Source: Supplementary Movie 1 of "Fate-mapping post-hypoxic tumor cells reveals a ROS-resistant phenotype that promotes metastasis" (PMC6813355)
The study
The authors build a genetic system meant to mark permanently cancer cells that have experienced low oxygen, and use it in 2D culture, 3D culture and mouse models of breast cancer to follow such cells.

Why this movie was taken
It is part of the basic characterisation of the reporter in 2D culture. MDA-MB-231 human breast cancer cells carry two lentiviral vectors. One encodes Cre fused to an oxygen-dependent degradation domain, driven by HIF-binding sequences (4xHRE). The other encodes DsRed with a stop codon, flanked by loxP sites, followed by GFP. Red is DsRed, made from the unrecombined reporter; green is GFP, made only after Cre has cut out DsRed. Cells are kept at 0.5% O2, 5% CO2 and 37 °C on the microscope. Single panel, overlay of the red and green channels, 10x objective, one image every 2 h; the printed clock runs from 0 to 148 hours. Scale bar 50 µm.

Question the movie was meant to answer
Does reporter colour change in individual cells kept at 0.5% O2, and if so, when and in how many of them?

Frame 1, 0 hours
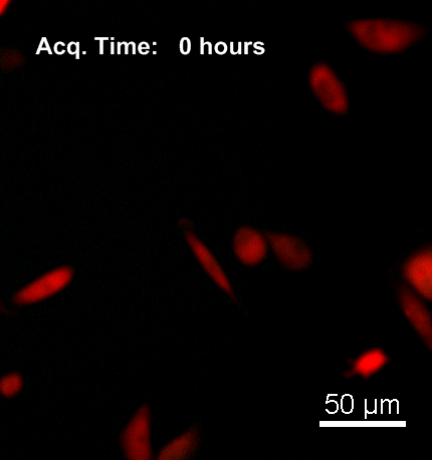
These MDA-MB-231 cells carry a two-part, irreversible memory of low oxygen. In oxygenated cells, prolyl hydroxylases use O2 to mark HIF-α and the degradation domain on Cre, so that VHL sends both to the proteasome. At 0.5% O2 hydroxylation should fail: HIF accumulates, drives Cre from the 4xHRE promoter, and the Cre protein itself survives. Cre that reaches the nucleus can then excise the floxed DsRed-stop cassette and let GFP be made. Because the cut is in DNA, daughters should inherit it, whereas DsRed already made must fade by turnover and dilution. GFP also needs some O2 to mature its chromophore, so its appearance may lag behind recombination.

At clock 0 every visible cell, about a dozen, expresses DsRed and none shows detectable GFP, so the reporter appears intact and Cre leak in this field is low. DsRed level varies between cells. A later description of this line says it was single-cell cloned (PMC8449249); if the same clone is used here, the spread reflects expression level and cell thickness more than vector integration. In the close-up cell DsRed is weaker centrally, probably over the nucleus, as expected for a bulky tetramer. The sparse cells range from spindle-shaped to rounded, typical of this mesenchymal-like line, with ample space to move and divide. What remains open is which cells will switch, and when.

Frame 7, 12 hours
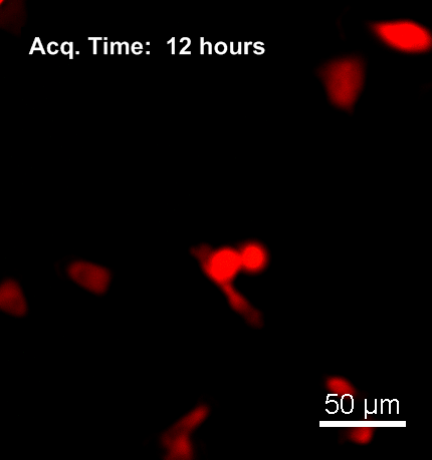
After 12 hours at 0.5% O2 the cells still move and divide, but none has detectable GFP. HIF-α can build up within hours of oxygen loss in other cultured cells, so the delay probably lies downstream: making enough Cre, cutting the cassette, then building up and maturing GFP. Slow oxygen loss from the medium could add to it. Recombination may already have happened unseen, since existing DsRed would persist.

The cell at the left completes a division: it rounds up by 6 h, pinches into a dumbbell at 8 h, and by 10 h is two separate daughters, both DsRed-positive. Early hypoxia has therefore not stopped this cell's cycle. The central pair draws together and is rounded by 12 h, perhaps entering or finishing mitosis, though retraction would look similar. DsRed brightens as cells round and dims as the daughters spread, supporting cell thickness rather than new synthesis as the main cause of these rapid changes.

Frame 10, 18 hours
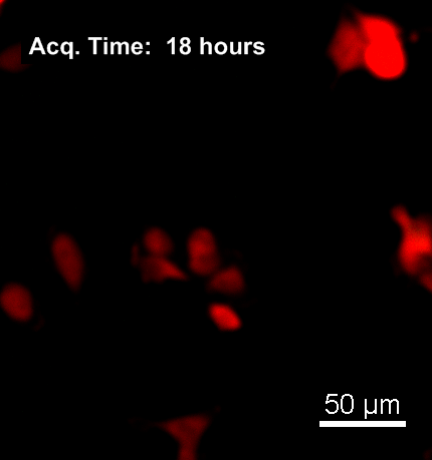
Eighteen hours into 0.5% O2 these cells are still proliferating and migrating, and none shows clear GFP. The central pair has probably divided: the two rounded cells become a compact, elongated mass by 14 h, spread into a chain by 16 h, and lie among about five separate cells by 18 h. Two divisions plus the spindle-shaped neighbour would give five, which favours mitosis over the simple retraction I left open earlier. The chain hides individual boundaries, however, so the lineage is inferred.

The spread cells in this cluster have dimmer DsRed than the rounded pair. Flattening is enough to explain this, so it is not evidence of recombination. The bright cell at the upper right rounds by 16 h and is part of a two-lobed mass at 18 h, either dividing or pressed against a neighbour.

If Cre has already cut the cassette in any cell, its GFP is still below detection. Continued division would pass such a cut to daughters and dilute their inherited DsRed.

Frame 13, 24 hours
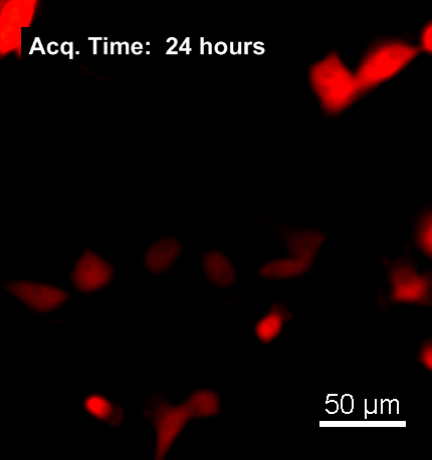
After a full day at 0.5% O2 the cells remain motile and still show only DsRed, so no cell has yet reported Cre recombination. In other mammalian cells eGFP fluorescence drops in near-anoxia, at 0.1–0.2 mmHg O2 (PMC3439463); 0.5% O2 is over ten times higher, so chromophore maturation may be slowed but is probably not the whole reason for a silence this long. Slow accumulation of Cre, or of GFP after the cut, seems likelier.

The central cluster disperses, as expected of mesenchymal-like cells. One small cell is stretched out and nearly tip to tip with a neighbour at 20 h, then moves away toward the lower edge, a compact, DsRed-bright body with a dim tail at 24 h. If tracked correctly, it travels roughly 80–100 µm in six hours. About six cells now derive from this area, so my count of five at 18 h probably missed an overlapping cell, weakening the two-division lineage.

The upper-right two-lobed mass resolves into an elongated cell and a second at the field edge, beside a square-shaped neighbour. Three cells, one of them a thin spindle, were already there at 16 h, so the mass was probably a rounded cell pressed against that spindle and no division is needed.

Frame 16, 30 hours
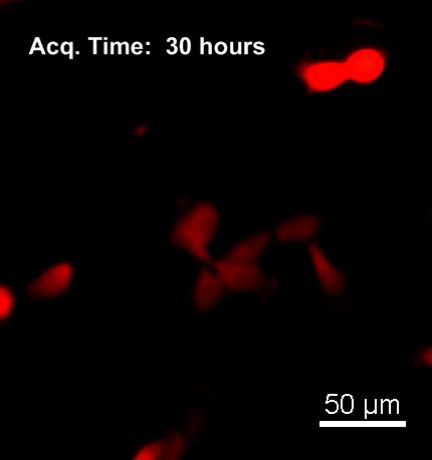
At 30 hours of 0.5% O2 the cells still report no recombination: each retains DsRed and none has detectable GFP. Their migration and shape changes continue, so the silence is not a general shutdown of the cells. Cre may be too scarce to have cut, or a cut may not yet have yielded enough GFP.

The two DsRed-bright upper-right cells change shape independently. One rounds by 28 h while its spindle-shaped neighbour shortens; by 30 h they touch, one rounded and the other elongated with a ragged, probably adhesive or protrusive, margin. There are two bodies before and after, so this dumbbell is contact, not proof of cytokinesis, though the rounded cell may be entering mitosis. The third cell seen at the edge at 24 h has left the field.

The compact cell from the centre appears to stretch and dim by 26 h, again favouring thickness. About six dim cells then regroup into a loosely touching chain, showing that their dispersal was reversible.

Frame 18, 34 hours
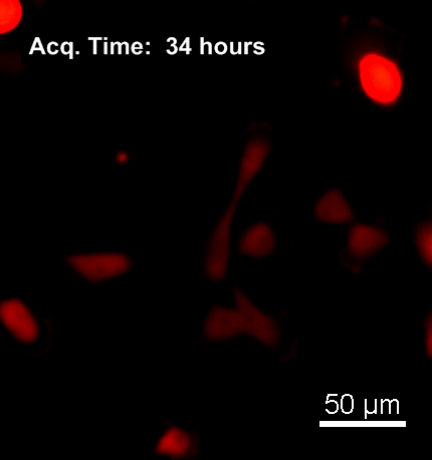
At 34 hours of 0.5% O2, recombination remains unproven in every cell: all keep DsRed and none shows unmistakable GFP. The thick, bright upper-right cell now has a trace of green-channel signal in its centre, also present in a rounded cell there at 32 h. Early GFP is possible, but it occurs where DsRed is most intense, so spectral bleed-through or DsRed's green-emitting immature form is at least as likely. Only persistence and growth as the cell flattens would support recombination.

The upper-right pair still forms two bodies at 32 h but one larger oval at 34 h, so the cells probably overlap or one has left; the predicted division is not supported.

The central chain disperses again. Its most stretched member reaches about 85 µm with a thin waist, but each side of the waist is as large as a whole neighbouring cell, so this is probably two cells joined by a bridge rather than one migrating cell under tension. The dim cells thus keep the motility to break and remake contacts.

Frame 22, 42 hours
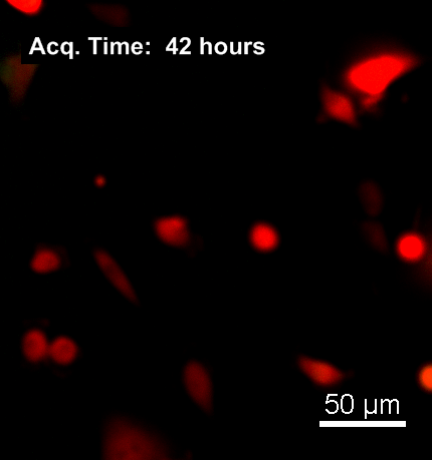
The first credible sign of Cre recombination has arrived: by 42 hours a flattened cell at the left edge has GFP with only weak DsRed, so bleed-through cannot easily explain it. A mixed GFP/DsRed cell appears there from 38 h, probably the same cell, still carrying DsRed made before the cut. A rounded cell at the lower right edge also has mixed signal, while equally bright rounded neighbours have none. Both lie at the field edge, so their switching times are unknown. A spindle-shaped cell at lower right has a first faint GFP component at 42 h. The upper-right trace fades as that cell flattens, favouring bleed-through.

Hypoxic cells still divide. One left-hand cell rounds at 36 h and is two daughters by 38 h; another rounds at 40 h and is a touching pair by 42 h. Their daughters show only DsRed, so cycling does not guarantee a switch.

The bridged pair of 34 h separates into two bodies by 36 h. The upper-right pair is also two bodies again at 36–38 h, so those cells had only overlapped.

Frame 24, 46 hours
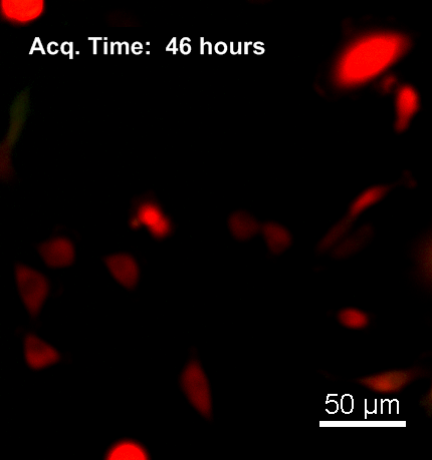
Recombination now looks likely in a cell inside the field. The spindle-shaped cell at lower right, only slightly mixed at 42 h, elongates by 44 h and carries a clearer GFP component over moderate DsRed by 46 h. Much brighter cells lack this, so bleed-through is a poor explanation; new GFP is probably accumulating alongside DsRed made before the cut. The rounded edge cell nearby keeps its mixed signal as it flattens by 44 h, supporting a real switch, and the left-edge cell remains GFP-positive with little DsRed while stretching into a spindle.

Proliferation continues without switching elsewhere. The rounded central cell divides by 44 h, and both daughters have spread by 46 h, dim in DsRed and without visible GFP. Its left neighbour rounds at 44 h and is two-lobed at 46 h, probably dividing; a free DsRed-bright fragment that had drifted up beside it is no longer seen apart from it. The uneven switching under shared hypoxia may reflect unequal Cre expression or HIF response; in a cloned line (PMC8449249) vector integration is a weaker explanation.

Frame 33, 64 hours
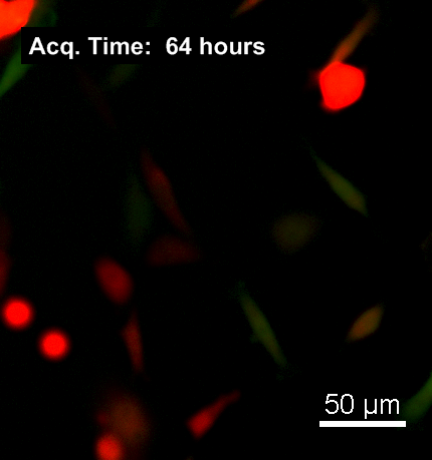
Recombination has gone from rare to common: by 64 hours at 0.5% O2, roughly half of about twenty visible cells carry GFP, some already with more GFP than DsRed and the rest mixed. The clearest switch is right of centre, where a dim DsRed cell gains GFP from about 48 h and is a GFP-dominant spindle by 58–64 h. No division is evident in it; GFP rises about tenfold while its weak DsRed changes little, so new GFP rather than DsRed loss drives the shift. One central daughter that was GFP-negative at 46 h follows from about 54 h, if tracked correctly.

The response stays asynchronous. The left-hand group remains DsRed-only, so Cre expression or HIF response probably varies. The very bright upper-right cell stays DsRed-dominant, but its weak green-channel signal grows steadily from 46 h while it is flat; its DsRed is too bright to tell early GFP from bleed-through. GFP cells also migrate in from the edges.

The two-lobed cell of 46 h becomes two DsRed cells by 56 h, supporting division. One daughter carries bright DsRed puncta at 48–50 h that fade by 56 h, perhaps remains of the fragment it met, swallowed. Two other DsRed cells are rounded at 64 h, perhaps in mitosis.

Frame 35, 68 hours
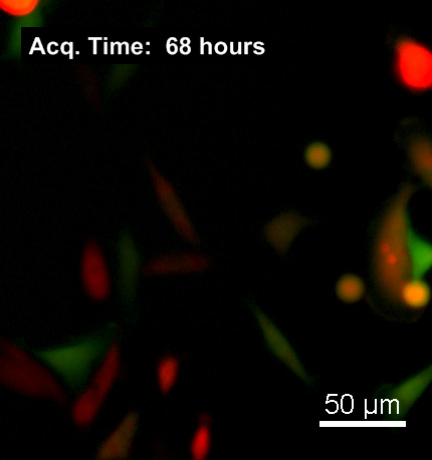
Cre-recombined cells are probably now entering division. The GFP-dominant spindle right of centre shortens by 66 h and is a sphere by 68 h, and the mixed cell at lower right rounds too. Neither has split, so detachment or stress remains possible. The sphere looks more mixed than the spindle did, probably because rounding lifts leftover DsRed that was too faint to display in the thin cell: an excised cassette should not return.

Switching also reaches the centre. The two sisters of the 46 h division were both free of GFP through 58 h; the upper one roughly doubles its GFP/DsRed ratio between 64 and 68 h, and the lower one starts to follow. Neither has divided, and DsRed hardly changes, so this is new GFP.

Unswitched cells are dividing as well. The two rounded DsRed cells at left are each a paired body by 66 h, supporting the mitosis suggested at 64 h. The GFP cell beside them crawled in from the left edge, so it is not a local switch.

A large mixed cell enters at right and shows DsRed-bright puncta, perhaps aggregates or lysosomal DsRed, which could help old DsRed persist after recombination. The brightest DsRed cell reaches the right edge, its recombination still undecided.

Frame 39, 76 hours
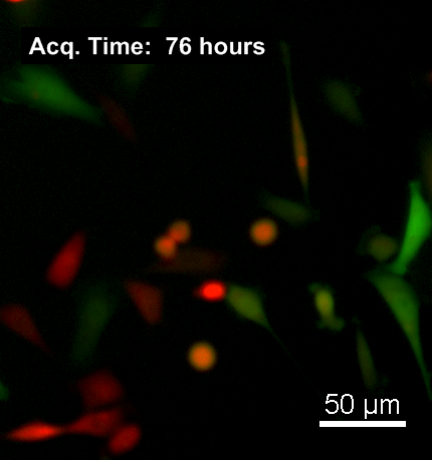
Recombined cells can divide at 0.5% O2 and pass the GFP state to both daughters. The mixed sphere at upper right, left open at 68 h, splits into two ragged-edged cells by 70 h; both are dim, GFP-dominant spindles by 72 h and then move apart. This fits inheritance of an excised cassette, although GFP protein shared at division contributes to their early signal. DsRed drops out of view as the daughters spread, partly because thin cells show little of it, so some may remain.

A cell can also switch and then divide in full view. The upper central sister, whose GFP has risen since about 62 h, is clearly mixed at 70 h, rounds by 74 h and is two-lobed at 76 h with GFP in both lobes, so it is probably dividing. Its undivided sister keeps gaining GFP, reaching about half its DsRed level by 76 h, so the two switched within hours of each other. Its right-hand neighbour rounds by 72 h yet is still single at 76 h. Other cells here go from sphere to two bodies within one 2 h interval, so this suggests mitotic delay or stress.

The lower-left cluster remains DsRed-dominant, so switching is still uneven. The GFP spindle at lower centre retracts by 76 h, leaving a thin tail, probably still adherent.

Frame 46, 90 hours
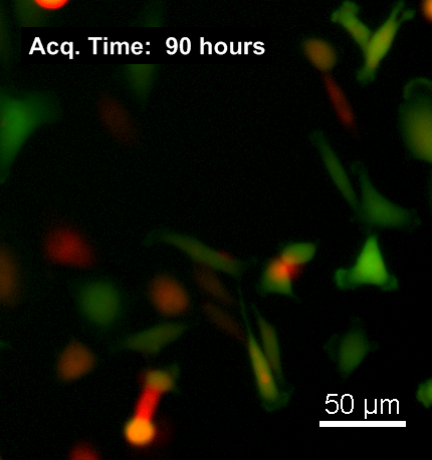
By 90 hours most visible cells carry GFP, leaving only a handful clearly DsRed-only. Switching now reaches the resistant left-hand side: a DsRed spindle near the left edge turns mixed between about 76 and 88 h without an evident division, so new GFP is probably building beside old DsRed. A neighbour shifts similarly. These cells seem slow rather than incapable of recombining.

Both states still proliferate. The GFP spindle that had drawn in by 76 h, if tracked correctly, is a sphere at 80 h and two small GFP bodies by 82 h, so its retraction led into mitosis. A DsRed-only cell at left rounds by 78 h, is two-lobed at 80 h and becomes two spread daughters by 84 h, neither with clear GFP. The mixed two-lobed cell of 76 h gives way to dim, spread cells by 80 h, supporting division. At right, one dim GFP cell is replaced by a matching pair by 84 h, probably its daughters. The long-rounded cell stays single at 78 h, then cannot be followed reliably.

The mixed-looking cluster right of centre is not a new switch: a DsRed-bright cell has crawled onto GFP-positive neighbours, overlapping their signals.

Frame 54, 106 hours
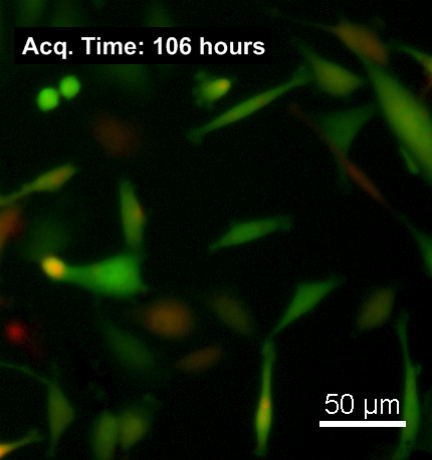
Recombined cells now dominate the population. Most of the roughly 25 visible cells carry mainly GFP, and the few that look DsRed-dominant are gaining it slowly. Between 90 and 106 h, GFP doubles over nearly steady DsRed in the blurred, almost stationary upper-left cell, and the GFP/DsRed ratio rises from about 0.3 to 0.6 in a second blurred cell left of centre and from about 0.2 to 0.4 in the thin spindle at right, if tracked correctly. No division is evident in these, so late cells are still converting; division of GFP cells and arrivals from outside add to the majority.

The clearest event is a division at upper left: a GFP spindle at 104 h is replaced by two equal GFP spheres by 106 h, so this lineage still completes mitosis promptly after four days at 0.5% O2. These rounded daughters show about 2.5 times more GFP than DsRed, whereas the 68 h sphere had more DsRed than GFP. Turnover and dilution have therefore thinned the old DsRed without clearing it. Other GFP cells keep small DsRed puncta, consistent with slowly degraded aggregates.

Motility persists: a bright GFP cell travels from right to left, about 150 µm in 16 h if tracked correctly.

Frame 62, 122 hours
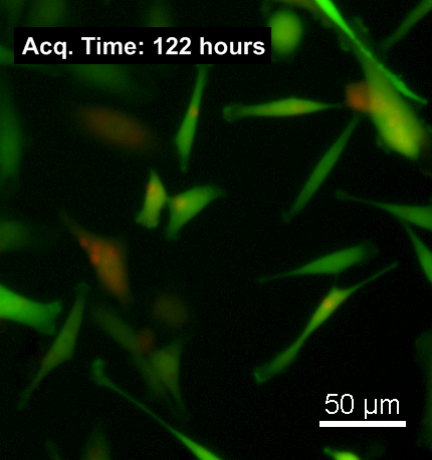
Nearly every in-focus cell now carries mainly GFP, and the last DsRed-dominant cells are still converting. A cell from the left edge has strong diffuse DsRed and some GFP at 112 h, and by 122 h its GFP has risen while DsRed has fallen, nearly doubling the ratio as it spreads. Spreading alone should dim both signals, so new GFP is accumulating. Its puncta stay DsRed-bright, supporting slower clearance from aggregates or lysosomes than from the cytoplasm. The blurred upper-left cell also keeps gaining GFP over steady DsRed.

Not every marked cell survives or stays attached. The dim mixed cell at right shrinks into a ragged, blebbed body by 116 h and is gone by 120 h, probably apoptosis followed by detachment; its trigger is unknown.

Its GFP neighbour pulls out a thread tens of micrometres long, probably a retraction fibre, which is lost by 122 h as the cell becomes a spindle. The touching pair left of centre were separate cells beforehand, so they are not new daughters. The paired spheres of 106 h had respread or left by 108 h, consistent with completed division.

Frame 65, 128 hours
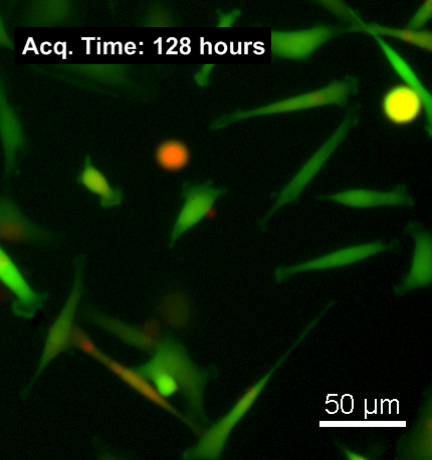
Two marked cells have probably entered mitosis after more than five days at 0.5% O2. The large mixed cell at upper right shortens into an oval by 124 h, compacts by 126 h and is a smooth sphere by 128 h. The blurred upper-left cell, nearly stationary for many hours, sharpens into a spindle by 126 h and is spherical two hours later. Neither has split and neither blebs, so mitosis fits, but detachment, stress or early death remains possible.

The second sphere has recombined: it carries clear green-channel signal that similarly bright rounded DsRed cells lacked early on, and while still flat at 124 h its GFP was about four-fifths of its modest DsRed, too much for bleed-through.

The left-hand cell that was converting compacts, then stretches into a spindle, with no further gain of GFP over DsRed by 126 h. The touching pair pulls apart, drawing out a thin tether at 124 h that is gone by 126 h, while GFP persists in both.

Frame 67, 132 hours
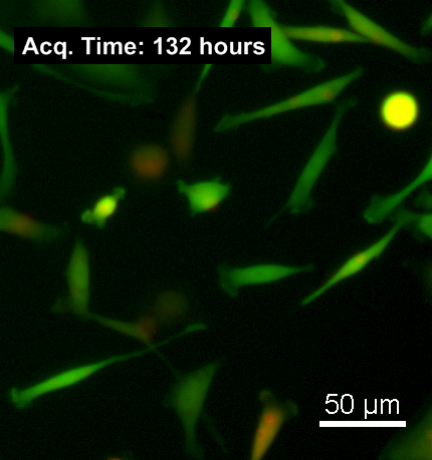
One of the two suspected mitoses probably completes, while the other stalls. The DsRed-dominant sphere at upper left is accompanied by 130 h by a second dim cell with a similar DsRed/GFP mix; by 132 h that cell is a spindle and the sphere is blurred. This fits division with one daughter spreading first, although a neighbour coming into focus is possible. The mixed sphere at upper right stays smooth and undivided for at least 4 h, suggesting mitotic delay or detachment.

Recombined cells remain highly motile. A small rounded GFP cell resting on a flat neighbour spreads by 130 h and is about 120 µm long by 132 h, so its earlier rounding was reversible. A GFP spindle from the lower edge travels about 100 µm in 4 h, if tracked correctly, carrying its DsRed-bright punctum.

No cell clearly switches. The DsRed-dominant spindle, if followed correctly, retracts its long tail and reaches the lower edge still mixed, so old DsRed clears slowly there or the cassette persists.

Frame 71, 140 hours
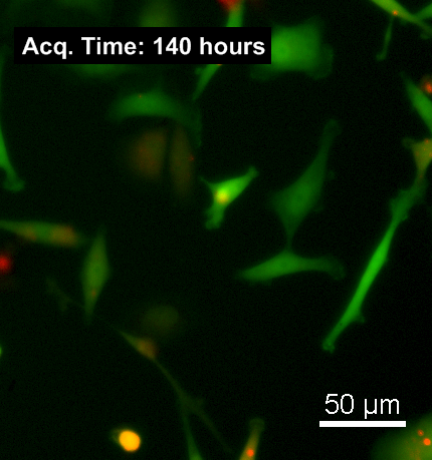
Recombination has not protected every cell: the mixed sphere at upper right dies, while most GFP cells keep migrating. After staying round for at least 4 h, it erupts into blebs and fragments at 134 h, so it probably died by apoptosis, perhaps after a failed mitosis. From 136 h a small DsRed-bright body lies nearby, against a GFP cell, possibly its remnant: GFP dims in acid and is degraded in lysosomes, where red fluorescent proteins resist proteolysis better (PMC9385206).

The upper-left sphere instead flattens between 136 and 140 h beside its similarly mixed neighbour, strengthening the case for completed division. Both carry GFP and still retain much DsRed, so their switch is far from cleared.

GFP cells still remake contacts: one becomes multipolar and holds a thin process against the cell below from 136 h onward. A mixed, DsRed-bright cell at lower left is rounded at 140 h, its fate open. No cell clearly switches.

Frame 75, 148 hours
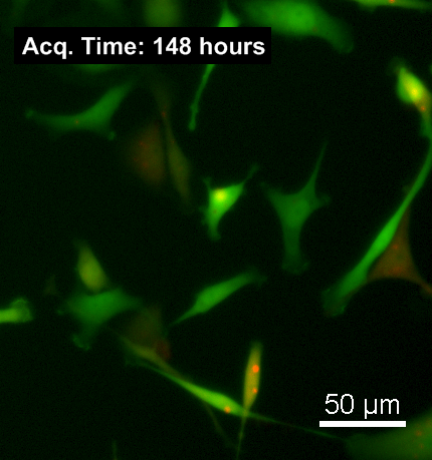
The population ends the movie largely recombined but not uniformly so. Of about twenty cells visible at 148 hours, most are GFP-dominant and only a few DsRed-dominant, including one that crawls in from the right edge by 146 h. That cell has GFP at roughly half its DsRed level, so it has probably recombined but clears DsRed slowly, or keeps uncut copies if it carries several. In the upper-left pair, the narrowing right-hand cell now shows slightly more GFP than DsRed while its neighbour hardly changes, so conversion is still creeping on even here. The strongly mixed signal at upper right probably comes from a GFP cell overlapping a mixed one.

Marked cells remain motile after six days of hypoxia. A GFP cell from the left edge travels about 90–100 µm in 8 h, and another trails a long thread while keeping its DsRed-bright punctum. The central contact breaks by 144 h. The rounded mixed cell leaves the lower edge undivided, so its fate stays unknown.

Without an oxygenated control here, the movie shows switching during hypoxia, not its oxygen dependence.

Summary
These MDA-MB-231 cells turn low oxygen into a heritable DNA change. At 0.5% O2, stabilised HIF should drive Cre from the 4xHRE promoter while the degradation domain spares the Cre protein. Cre then excises the DsRed-stop cassette and GFP is made, while old DsRed fades slowly. The movie shows only the two reporters, so HIF and Cre activity are inferred.

At 0 h about a dozen cells all carried DsRed, without detectable GFP. They moved and divided for over 30 h without a convincing switch. The first credible GFP cells appeared at 38–42 h, and by 64 h roughly half the visible cells carried GFP, some of them already with more GFP than DsRed. Switching was asynchronous and did not visibly require division: GFP rose first, over DsRed that changed little. A mixed cell divided at 68–72 h into two GFP-dominant daughters, consistent with inheritance of the cut. GFP cells dominated by 106 h and still did at 148 h, most of them motile; the remaining DsRed-dominant cells that could be measured also carried GFP. At least one marked cell died.

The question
Yes, individual cells change from DsRed to GFP, but the movie answers "when" and "how many" only partly. The best-followed switches are a lower-right spindle (from 42 h), a cell right of centre (48–64 h, GFP up about tenfold), two central sisters (from about 62 and 66 h) and a left-edge spindle (76–88 h). A blurred upper-left cell converts far more slowly, gaining GFP from about 90 to 124 h. Population change is plain across the frames at 0 and 30 h (no clear GFP), 64 h (about half) and 122 h, when every cell that could be measured carried GFP. These times mark visible GFP, which follows the cut by an unknown delay. Division, migration across the field edges and cell loss prevent a true conversion rate. Without a normoxic control, oxygen dependence is not tested here.

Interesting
DsRed-bright puncta persist in GFP-dominant cells (122 and 148 h). They may be lysosomal or aggregated DsRed, so residual DsRed need not mean an uncut cassette. Some could be swallowed debris: a free DsRed-bright fragment vanished as it met a dividing cell at 44–46 h, and one daughter then carried bright puncta for several hours. The puncta are certain, their identity is not; lysosomal co-staining and DsRed pulse-chase would test it.

Cells sharing the same chamber switch days apart, yet the two central sisters switched within hours of each other. The line is described as single-cell cloned (PMC8449249), so inherited differences in Cre expression or HIF response are likelier than vector copy number. The spread is clear, the cause unknown, and one sister pair is weak evidence. Lineage tracking of many sister pairs with a live HIF reporter, and genomic PCR for excision, could separate these and locate the lag.

Some cells stay round for hours; one mixed cell, a sphere by 128 h, blebbed and fragmented at 134 h. This could be mitotic arrest followed by apoptosis, although other cells divided within one 2 h interval. Confidence is low, since few cases were seen. Histone and caspase reporters, imaged every few minutes in hypoxia and normoxia, would test it and control for phototoxicity.

